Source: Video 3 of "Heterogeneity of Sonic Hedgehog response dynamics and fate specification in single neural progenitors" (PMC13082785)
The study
The authors film live zebrafish embryos carrying two fluorescent reporters, track individual neural progenitors, and compare each cell's response to the morphogen Sonic hedgehog (Shh) with the fate it adopts.

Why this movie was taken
It is one of the datasets used for cell tracking, covering the anterior spinal cord (about somite levels 4-9) as the neural tube forms. No drug or mutation is described. Blue should be membrane EBFP2, a cell-tracking label; the methods describe mosaic mRNA injection at the 8- to 16-cell stage. Red should be ptch2:kaede, photoconverted to red by the 405 nm laser, reporting Shh response. Green should be olig2:gfp, a fate reporter used to identify motor neuron progenitors. Embryos were mounted dorsally for confocal imaging; stacks were typically about 303 x 303 x 120 µm, every 6 min. The printed clock (hh:mm, apparently hours after fertilisation) reads 08:00 in the first frame and 17:54 in the last. The number of frames suggests there may be more than one view or repeated passes; this is not stated. Scale bar: the Video 2 legend says 10 µm, "same below", but the typical field size would suggest nearer 20 µm, so it is uncertain.

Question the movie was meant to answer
How do cells in this region move, and where and when does each reporter appear, as the anterior neural tube forms?

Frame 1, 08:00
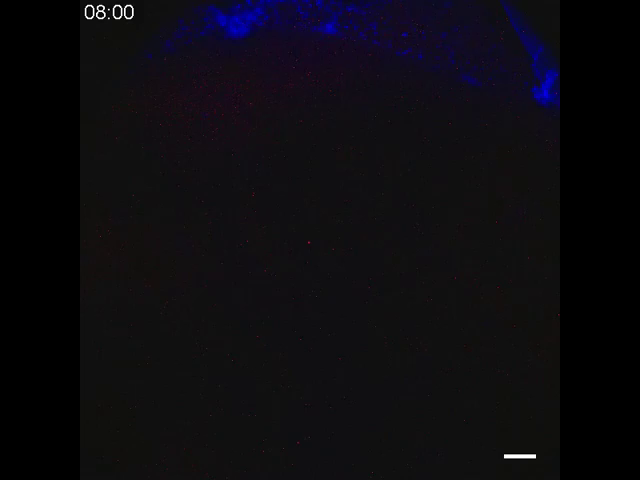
The tissue being filmed will become the anterior spinal cord. In zebrafish, neural plate cells converge on the midline and pack into a solid keel and then a rod, which later opens a lumen. Shh from the midline, first the axial mesoderm that forms notochord and later also the floor plate, reaches these cells while they are still moving and relieves Patched inhibition of Smoothened, so Gli factors switch on targets. One target, ptch2, encodes a receptor that restrains the pathway, so ptch2:kaede reports Shh response; because Kaede is stable, its brightness reflects accumulated response more than signalling at that instant. Intermediate Shh response typically permits olig2, which marks motor neuron progenitors. Tracking cells should show whether each one's response history matches its fate despite this movement.

At 08:00 the embryo should be in mid-to-late gastrulation, before a keel exists. Membrane-EBFP2 marks only a punctate band and the tip of one epithelial sheet along a curved edge, probably the advancing blastoderm margin with mosaic label; no organised neural tissue can be recognised. No olig2:gfp is evident, and the faint, diffuse ptch2:kaede-channel haze beside the margin cannot be assigned to cells, so it is probably background. The dark remainder is probably mostly yolk that the blastoderm has not yet covered, so it says nothing about Shh response in neural cells.

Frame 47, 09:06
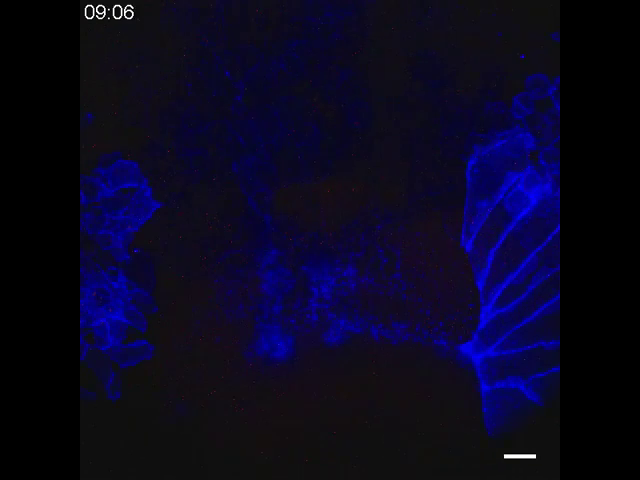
The embryo is still in gastrulation, and the blastoderm appears to be spreading over the yolk by epiboly while its sides draw together. A punctate membrane-EBFP2 patch advances steadily with the curved margin and the dark area ahead of it shrinks, as uncovered yolk should. Labelled cells on both flanks move inward, narrowing the gap between them. This fits convergence and a margin tightening around the remaining yolk, though embryo rotation or drift could add to the motion.

From about 08:36, dim membrane outlines of deep cells follow behind the punctate patch, between the flanks, with a thin bright line running along the axis among them. This is probably the first midline tissue to enter, weakly labelled or lying deep.

The large, flat, tapering cells with long straight junctions are probably enveloping-layer epithelium. In other work, actomyosin tension and the yolk syncytial layer pull this margin vegetally, stretching its cells. The punctate patch could be dorsal forerunner cells or yolk-margin vesicles.

No olig2:gfp is evident. Some faint ptch2:kaede-channel haze travels with the tissue, so it is not all fixed background, but it could be autofluorescence and does not establish Shh response.

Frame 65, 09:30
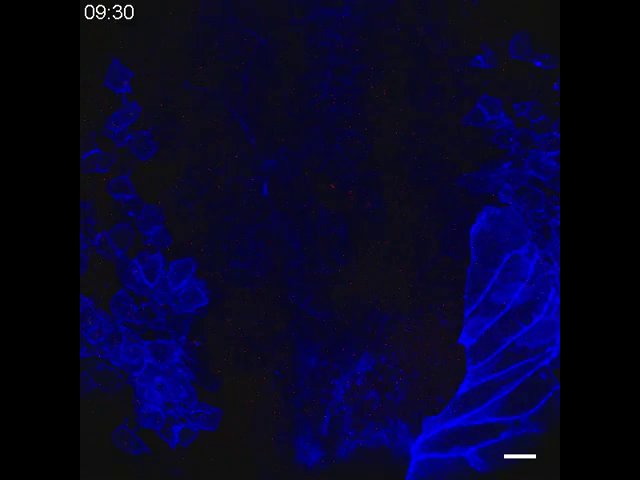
Epiboly and convergence are still running together, now with clearer evidence that the tissues really move relative to one another. The punctate margin advances vegetally at a roughly steady pace and has almost left the field. Deep cells on the facing flank travel only about half as far in that direction, while the two labelled populations shift toward each other. Simple drift cannot produce these opposing motions.

More small polygonal cells enter on both flanks, narrowing the strip between them. That strip is not empty: its dim membrane outlines resolve by about 09:30 into a narrow column of closely stacked, transversely elongated cells with rounder cells beside it. This is probably axial mesoderm, the future notochord and an Shh source, although overlying neural plate could contribute. In other work, zebrafish axial mesoderm cells elongate and align mediolaterally in late gastrulation as they intercalate (PMC5882663).

The large enveloping-layer cells keep their long junctions as their leading ends swing inward, fitting a narrowing margin under tension. Because the puncta stay joined to this epithelial edge, vesicles at the yolk margin become likelier for that band, though forerunner cells could form the clusters behind it.

Neither olig2:gfp nor cell-associated ptch2:kaede is evident, so these movements precede detectable reporter signal here.

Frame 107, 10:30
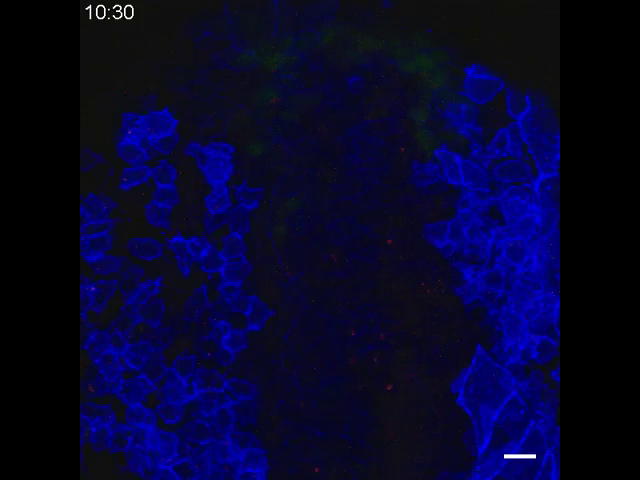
Convergence continues as gastrulation gives way to axis formation, and extension now accompanies it. Deep cells on both flanks move steadily inward, the side opposite the large epithelial cells moving in further, and narrow the strip between them by roughly a third, while more labelled cells arrive from lateral positions. The dim column of stacked midline cells instead slides posteriorly, farther than most flank cells, and between 10:00 and 10:30 its rear outpaces its front, stretching it by about a tenth. Some gaps persist between flank cells, probably unlabelled neighbours in a mosaic tissue.

The first plausible olig2:gfp signal emerges around 10:00 as a faint patch beside the midline. By 10:30 it forms an anterior arch of faint, roughly cell-sized patches with two flanking limbs. This could mark early olig2 activation, though it is still dim enough that autofluorescence or embryo curvature could shape it. Small puncta in the ptch2:kaede channel move with the midline tissue; cytoplasmic Kaede should fill cells, so they do not yet demonstrate Shh response.

The punctate margin has left the field, yet the enveloping-layer edge remains, so the inner edge I linked to the narrowing margin is probably partly a boundary with unlabelled epithelium.

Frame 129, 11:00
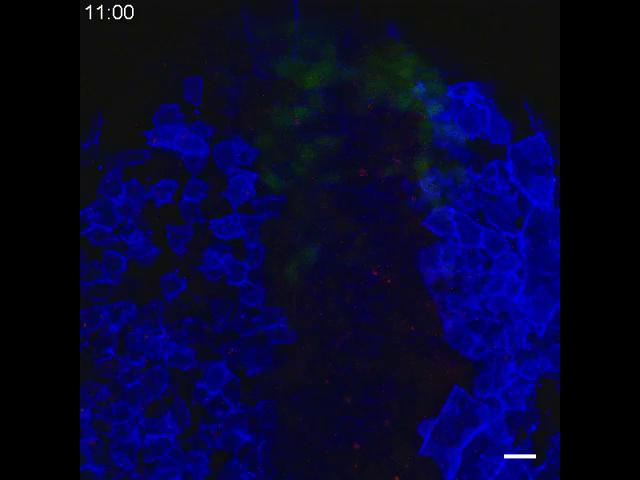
Reporter-positive cells are accumulating on both sides of the midline as convergent extension continues. The green-channel signal strengthens steadily, and the arch resolves into two groups of cell-sized patches that move closer together, with further patches trailing posteriorly. This paired, tissue-following pattern makes autofluorescence or curvature less likely and fits the bilateral olig2 domains known from the early neural plate. Newly made Kaede is also green until photoconverted, but in a companion embryo without olig2:gfp the ptch2:kaede-rich midline shows almost no green, so its contribution is probably small. From about 10:48 the signal overlaps some membrane-EBFP2 cells on one flank, but overlap alone does not prove they express it.

Flank cells keep shifting medially, and the strip between them narrows modestly. Midline tissue, including the reporter-positive cells, slides posteriorly past the sparser flank, which barely moves that way, and its posterior part again travels farthest, so the axis lengthens. On the sparser flank, labelled neighbours contact and separate while changing shape, consistent with individual cells rearranging among unlabelled ones, as in mediolateral intercalation.

Photoconverted ptch2:kaede still appears only as moving puncta. That does not show that olig2 precedes Shh response: maturation, conversion and detection limits could all delay this signal.

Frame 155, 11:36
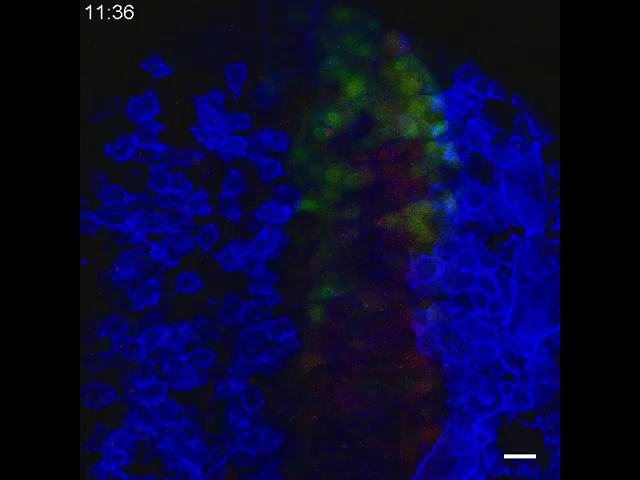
Shh response is now becoming detectable. From about 11:12-11:18, diffuse ptch2:kaede signal builds along one side of the midline strip and in the medial tissue, spreading through cell-sized areas rather than staying in the earlier puncta. Medial cells between the olig2:gfp groups show ptch2:kaede with little green, whereas several cells on the denser flank, one tapering toward the midline, carry both. This fits stronger response near the Shh source and olig2 induction at intermediate levels. It also suggests that unconverted Kaede adds little to the green signal, though some posterior signal could lie in adaxial mesoderm, another known ptch2-expressing tissue.

The two sides are unequal. The olig2:gfp groups are nearly equally bright, yet ptch2:kaede is about twice as bright in the denser flank's group. Depth alone should dim both reporters, so uneven photoconversion or a real lag in accumulated response is likelier.

The olig2:gfp cells brighten and become individually distinct as their two groups converge, mostly through movement of the sparser flank's group. They also move posteriorly while the lateral cells beside them do not, the rear cells going farthest, so extension continues. On the denser flank, some EBFP2 cells now appear to express olig2:gfp, while most lateral cells remain reporter-negative. Sparser-flank cells continue rearranging and closing toward the midline, so reporter patterning and convergence overlap.

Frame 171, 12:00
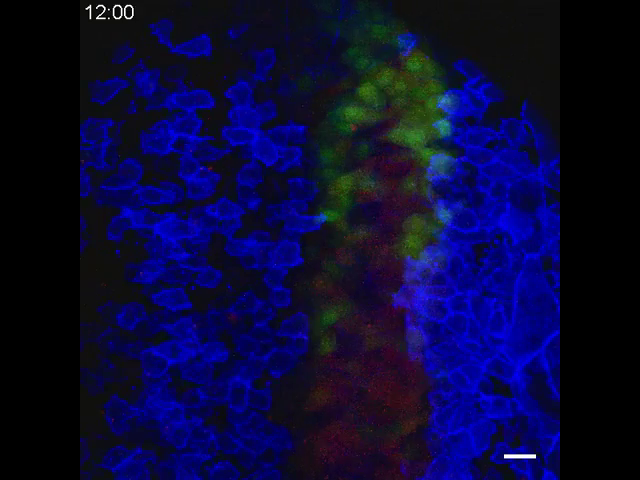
The tissue keeps narrowing and lengthening together, as in convergent extension, while reporters keep accumulating. On the sparser flank, lateral cells move medially faster than cells nearer the midline, so they catch up and crowd, and some become mediolaterally elongated. The gap between the mid-level olig2:gfp groups shrinks by roughly a quarter, mostly from that side, while olig2:gfp cells along it spread apart anteroposteriorly. Intercalation probably drives this, although tilt or movement between depths could contribute.

The ptch2:kaede signal gradually fills the posterior medial tissue almost from side to side, so its earlier one-sidedness there was probably tilt or detection rather than unequal Shh response. Green hardly rises in the same tissue, again showing that unconverted Kaede adds little to it. Interspersed dim medial cells may have responded less or later.

The olig2:gfp cells brighten anteriorly and in the trailing posterior group. On the denser flank, medial EBFP2 cells wedge inward and gain diffuse reporter signal, fitting recruitment of new responders near the midline, though overlapping neighbours remain possible. Farther lateral cells stay reporter-negative.

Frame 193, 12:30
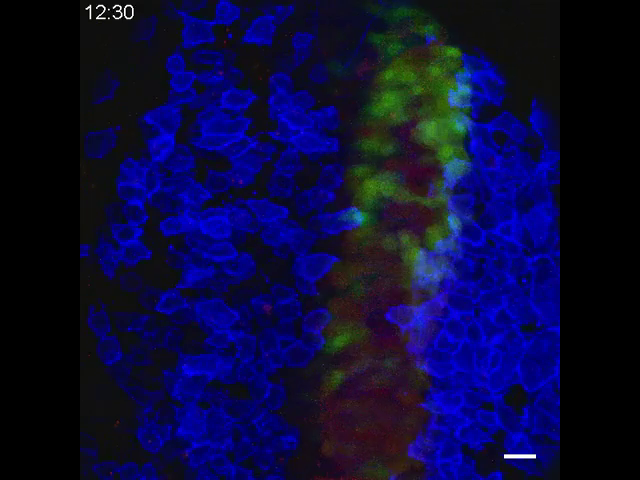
Convergent extension continues, and the two olig2:gfp populations now begin to meet across the midline. The midlevel reporter domain narrows by about a fifth, while olig2:gfp cells along the sparser flank spread further apart anteroposteriorly. Far lateral cells there still move medially nearly twice as fast as cells beside the domain. The denser flank's anterior border shifts the same way, and large surface cells give way to smaller ones, so tilt or a depth change adds to the motion.

From about 12:12, a thin olig2:gfp-positive bridge forms across the ptch2:kaede-rich midline cells, probably one or more mediolaterally stretched, intercalating cells, although overlap in depth could mimic this. More posterior medial cells also look transversely elongated.

On the denser flank, EBFP2 cells wedge further inward; those next to the olig2:gfp group brighten, while a more posterior one carries ptch2:kaede with little green. This fits olig2 activation spreading posteriorly among Shh responders. On the sparser flank, green brightens at only one end of an elongated EBFP2 cell; cytoplasmic GFP should fill it, so an overlapping neighbour is likelier.

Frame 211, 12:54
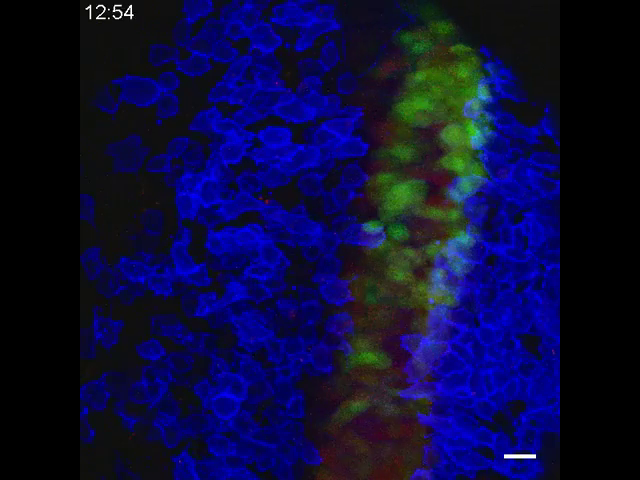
Convergent extension continues, drawing the two olig2:gfp populations closer across the midline. Outer sparser-flank cells move medially about twice as far as cells beside the reporter domain, so the labelled cells pack closer and many lie transversely elongated, fitting intercalation. Posterior olig2:gfp patches move inward and spread further along the axis, their distance from the midlevel group growing by about a tenth.

The olig2:gfp-poor, ptch2:kaede-positive gaps in the midline shrink, and the bridge becomes thicker on the denser-flank side. Further olig2:gfp builds just posteriorly, in cells whose ptch2:kaede was already detectable. This supports olig2 spreading among Shh responders, although inward movement and depth changes could also fill the gaps. On the denser flank, tapered EBFP2 cells still press toward the midline.

The green-tipped EBFP2 cell has resolved into compact olig2:gfp-positive cells beside an EBFP2 cell carrying ptch2:kaede with little green. That favours the earlier overlapping-neighbour reading; no division can be established.

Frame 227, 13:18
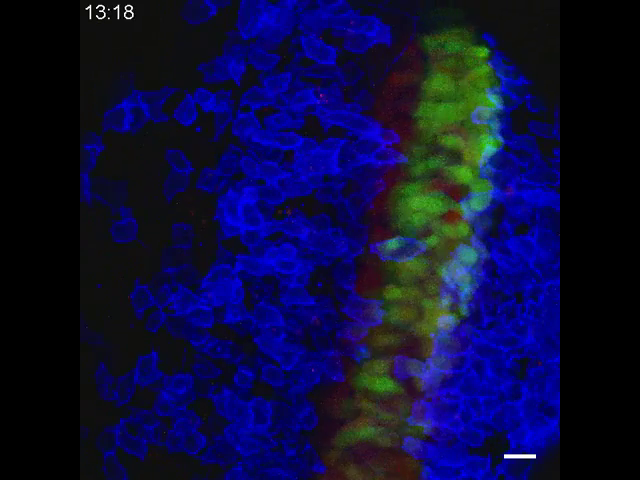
The neural tissue keeps converging and extending while the two olig2:gfp groups knit into a nearly continuous domain. Anteriorly, olig2:gfp cells now stack as transverse bars, and the posterior patches move about a tenth further from the midlevel group. Outer sparser-flank cells again outpace those in the domain. The EBFP2 cell at its border stretches to roughly twice its former width, wedging medially among olig2:gfp cells, strong support for mediolateral intercalation. Green at its upper edge could still be a neighbour.

Far laterally, a reporter-negative cell rounds up by 13:06, becomes two daughters by 13:12 and both reshape by 13:18, so proliferation continues during convergence.

Posterior olig2:gfp strengthens among ptch2:kaede-positive cells, but a few midline cells remain ptch2:kaede-rich and olig2:gfp-poor, possibly future floor plate. A similar strip is clearer along the sparser flank. Shh response should fall laterally within the neural plate, so this is probably adaxial mesoderm seen through depth: in a companion cross-section of similar age, ptch2:kaede also forms two walls that descend below the neural tissue, either side of an unlabelled midline space where the notochord should lie. Weak neural responders below the olig2 threshold could still contribute.

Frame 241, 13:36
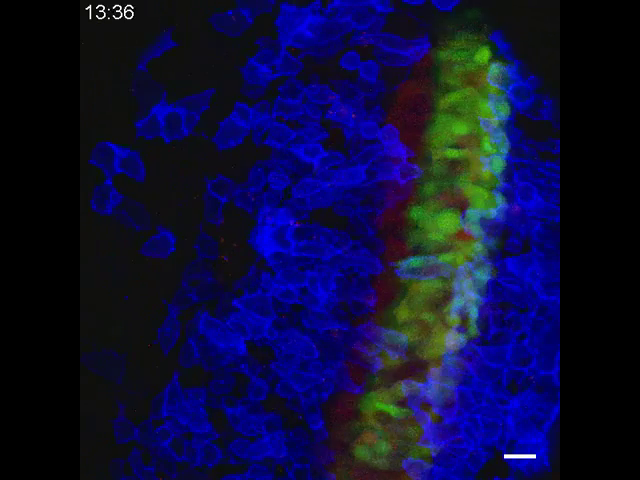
Convergent extension continues, and intercalation at the domain border is now especially clear. The EBFP2 cell wedged among the olig2:gfp cells stretches by about another fifth while flattening along the axis, so it nearly reaches labelled cells of the opposite flank. Green now follows most of its length, making its own olig2:gfp expression more plausible than before, though overlapping neighbours remain possible. Outer sparser-flank cells move medially about twice as far as the domain, whose whole-body sideways shift partly reflects drift. The domain lengthens slightly as posterior olig2:gfp cells move away from the anterior ones.

Far anteriorly on that flank, a single reporter-negative cell at 13:30 is replaced by two small round cells at 13:36, probably a fresh division.

The midline ptch2:kaede-rich, olig2:gfp-poor patches shrink but persist. The dim lateral ptch2:kaede strip travels with the domain and gains no obvious olig2:gfp, modestly favouring adaxial mesoderm over progenitors about to activate olig2.

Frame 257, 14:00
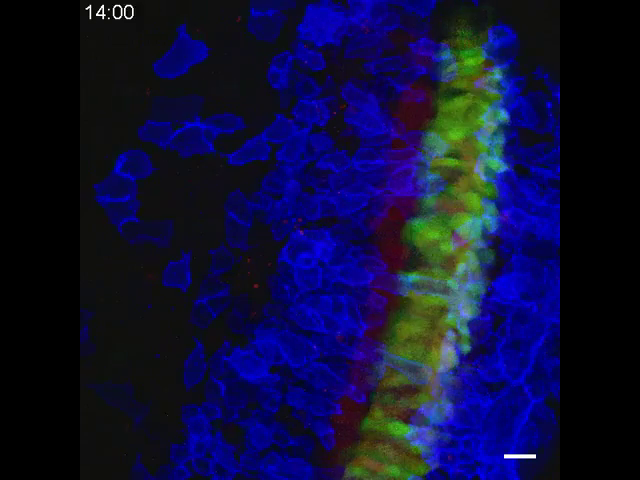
Cells are still intercalating at the domain border, and a second example is now clear. More posteriorly, an EBFP2 cell that was broad and angled at the sparser-flank edge has become a slender transverse bar reaching across most of the reporter domain. The earlier intercalating cell stops lengthening but now meets the opposite flank's labelled cells. Green fills most of it, strengthening the case for its own olig2:gfp. Other EBFP2 cells now line the anterior sparser-flank border with green overlap; they may be newly joined progenitors, though depth could also bring them into view.

Lateral cells keep moving medially while the domain's midline position changes little. Posterior olig2:gfp cells move slightly further from the midlevel group and stack as transverse bars, fitting a compacting keel. The ptch2:kaede-rich midline patch there is reduced to thin bars between them. The lateral ptch2:kaede strip still lacks olig2:gfp, again favouring adaxial mesoderm. Large flat cells reappearing over the denser flank suggest a shift in sampled depth.

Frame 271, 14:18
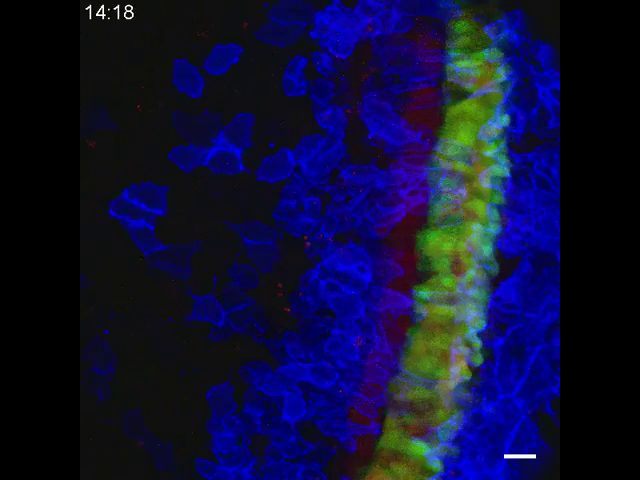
The neural domain keeps narrowing and lengthening as more border cells are drawn into it. Anterior olig2:gfp cells hold nearly still while posterior ones move away, so the spacing between the two intercalating EBFP2 bars grows by about a tenth. The posterior bar swings further toward transverse. Several green-overlapping EBFP2 cells at the anterior sparser-flank border now lie inside it as transverse bars, supporting real entry into the domain over a mere depth change.

Far lateral cells still move medially two to three times as far as the domain. One elongated, reporter-negative cell there contracts to a ragged outline by 14:06, becomes two compact daughters by 14:12, and these separate and spread by 14:18: mitosis during convergence.

Tapered and transversely elongated EBFP2 cells increasingly overlap the lateral ptch2:kaede strip, pointing toward the domain without obvious olig2:gfp. They may be more dorsal progenitors overlying adaxial mesoderm: companion cross-sections show labelled nuclei above and lateral to the deep ptch2:kaede walls. Labelled adaxial cells, or weakly responding progenitors within the strip, remain possible.

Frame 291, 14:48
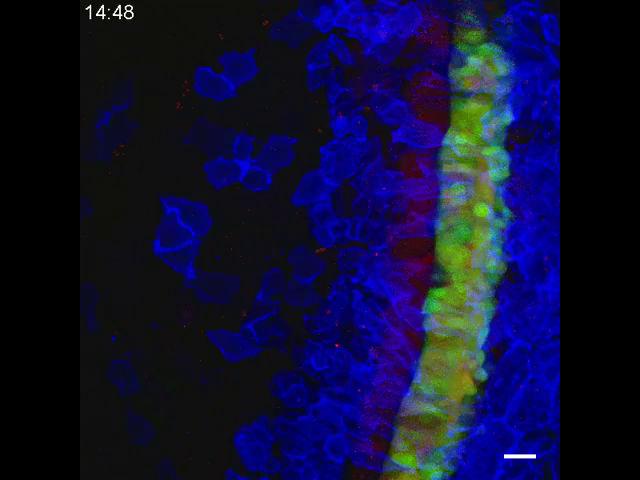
Medial convergence is compacting the neural progenitors further. Far-lateral cells travel medially more than twice as far as the domain's near edge, while its opposite edge moves less, so the olig2:gfp domain narrows by roughly a tenth to a fifth at mid and posterior levels. Posterior EBFP2 bars shift posteriorly more than midlevel cells, fitting continued extension, although tilt could exaggerate both changes.

The midlevel ptch2:kaede-rich, olig2:gfp-poor midline patch fades from about 14:36 and is gone by 14:42, although a posterior one persists. Neighbours may have covered it, or its cell may have moved deeper or gained olig2:gfp; loss of Shh response is unlikely because Kaede is stable. The lateral strip remains olig2:gfp-poor behind a sharp border, with transverse EBFP2 cells overlapping it. That border may therefore separate neural tissue from adaxial mesoderm rather than two neural fates.

Far laterally, a small cell opens between four EBFP2 neighbours from 14:36. No neighbour rounds up or splits beforehand, so insertion from another depth is likelier than division. One of the neighbours does then contract and round up by 14:48, possibly entering mitosis, but no daughters are seen yet.

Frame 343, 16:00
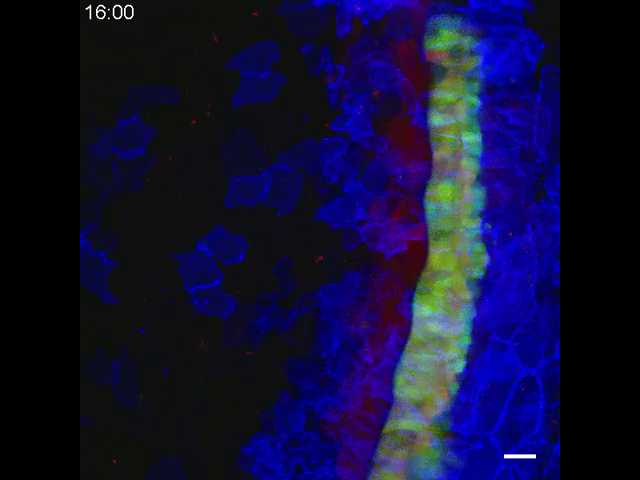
The neural progenitors are packing into a narrower, straighter column, probably the transition from keel to rod. The anterior and midlevel olig2:gfp domain narrows by about a sixth, with little narrowing posteriorly, and its cells become a more regular stack of transverse bars. Anterior and posterior olig2:gfp cells also move apart by nearly a tenth, so the column lengthens as it narrows. A notch in the sparser-flank border closes gradually, leaving a smooth edge by about 15:42. The whole tissue, column included, shifts anteriorly after 15:24, so drift or tilt contributes. A ptch2:kaede-rich, olig2:gfp-poor bar persists anteriorly.

Beside the domain, EBFP2 cells overlapping the lateral ptch2:kaede strip gain no clear olig2:gfp. Fainter ptch2:kaede and transverse outlines now appear on the denser flank too, so the strip is probably bilateral, its asymmetry reflecting tilt, as expected of adaxial mesoderm.

Far laterally, the rounded EBFP2 cell spreads back to its neighbours' size by 15:06 without visible daughters, so it probably did not divide, while the small cell that had opened beside it shrinks and is gone by about 15:18, having left the layer or moved to another depth. The group then partly separates and rejoins, fitting continued neighbour exchange, probably in flattened non-neural ectoderm.

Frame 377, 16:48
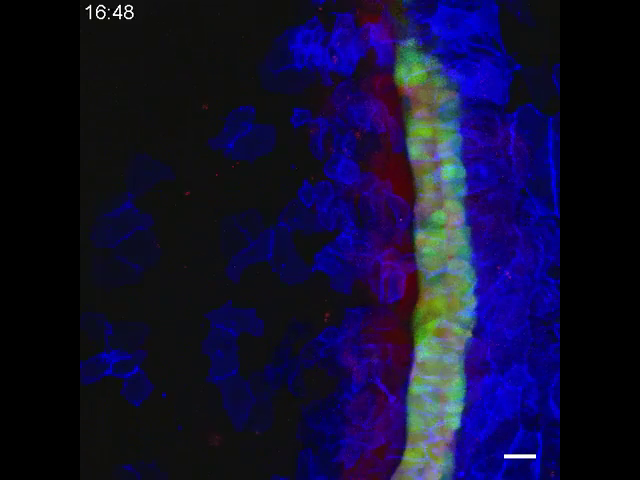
The progenitors now seem to be organising about a midline rather than narrowing further. Domain width barely changes at mid and anterior levels, but the column straightens, and a thin longitudinal seam grows clearer and more central from about 16:18. Many bars that spanned the olig2:gfp domain now appear as left and right halves. In zebrafish, rod progenitors meet at a forming apical midline and often divide across it; either could produce this pairing, but no midline division is resolved, and rotation could expose the seam. No lumen is visible. The posterior shift of all tissues after 16:36 is mostly drift.

The anterior ptch2:kaede-rich, olig2:gfp-poor area persists. The lateral strip remains olig2:gfp-poor, and its denser-flank counterpart is clearer, supporting a bilateral tissue.

Beside the sparser-flank strip, an EBFP2 cell rounds up by 16:36 and two compact cells lie there by 16:48, probably a division. Farther laterally, a three-cell group elongates along the axis while approaching the domain.

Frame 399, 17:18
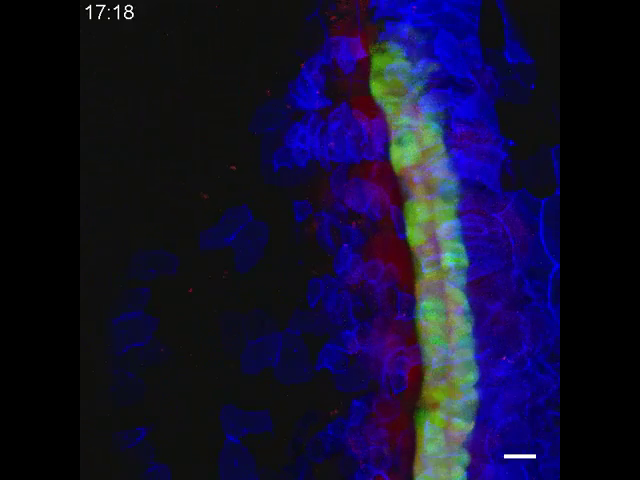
The neural progenitors are consolidating into left and right halves. Paired olig2:gfp cells now flank the central seam along much of the column, and it runs as a thin ptch2:kaede-richer, olig2:gfp-poorer line continuous with the anterior olig2-poor area. That line could be apical cell ends meeting at the midline or future floor plate seen through depth; no lumen or midline division is visible. The column narrows slightly at its midlevel bulge, but not consistently elsewhere. Lateral cells travel posteriorly about as far as the domain, so this shift is mostly embryo movement rather than axis extension.

The tissue beside the column looks more organised. Anteriorly on the sparser flank, EBFP2 cells align as a block stretched along the axis, and an arched border encloses transverse outlines on the other flank. Both resemble somites, modestly favouring adaxial mesoderm for the olig2-poor ptch2:kaede strips, though elongated lateral neural progenitors could also contribute. The outermost lateral cells shift medially and form a narrower file, but rotation could exaggerate this.

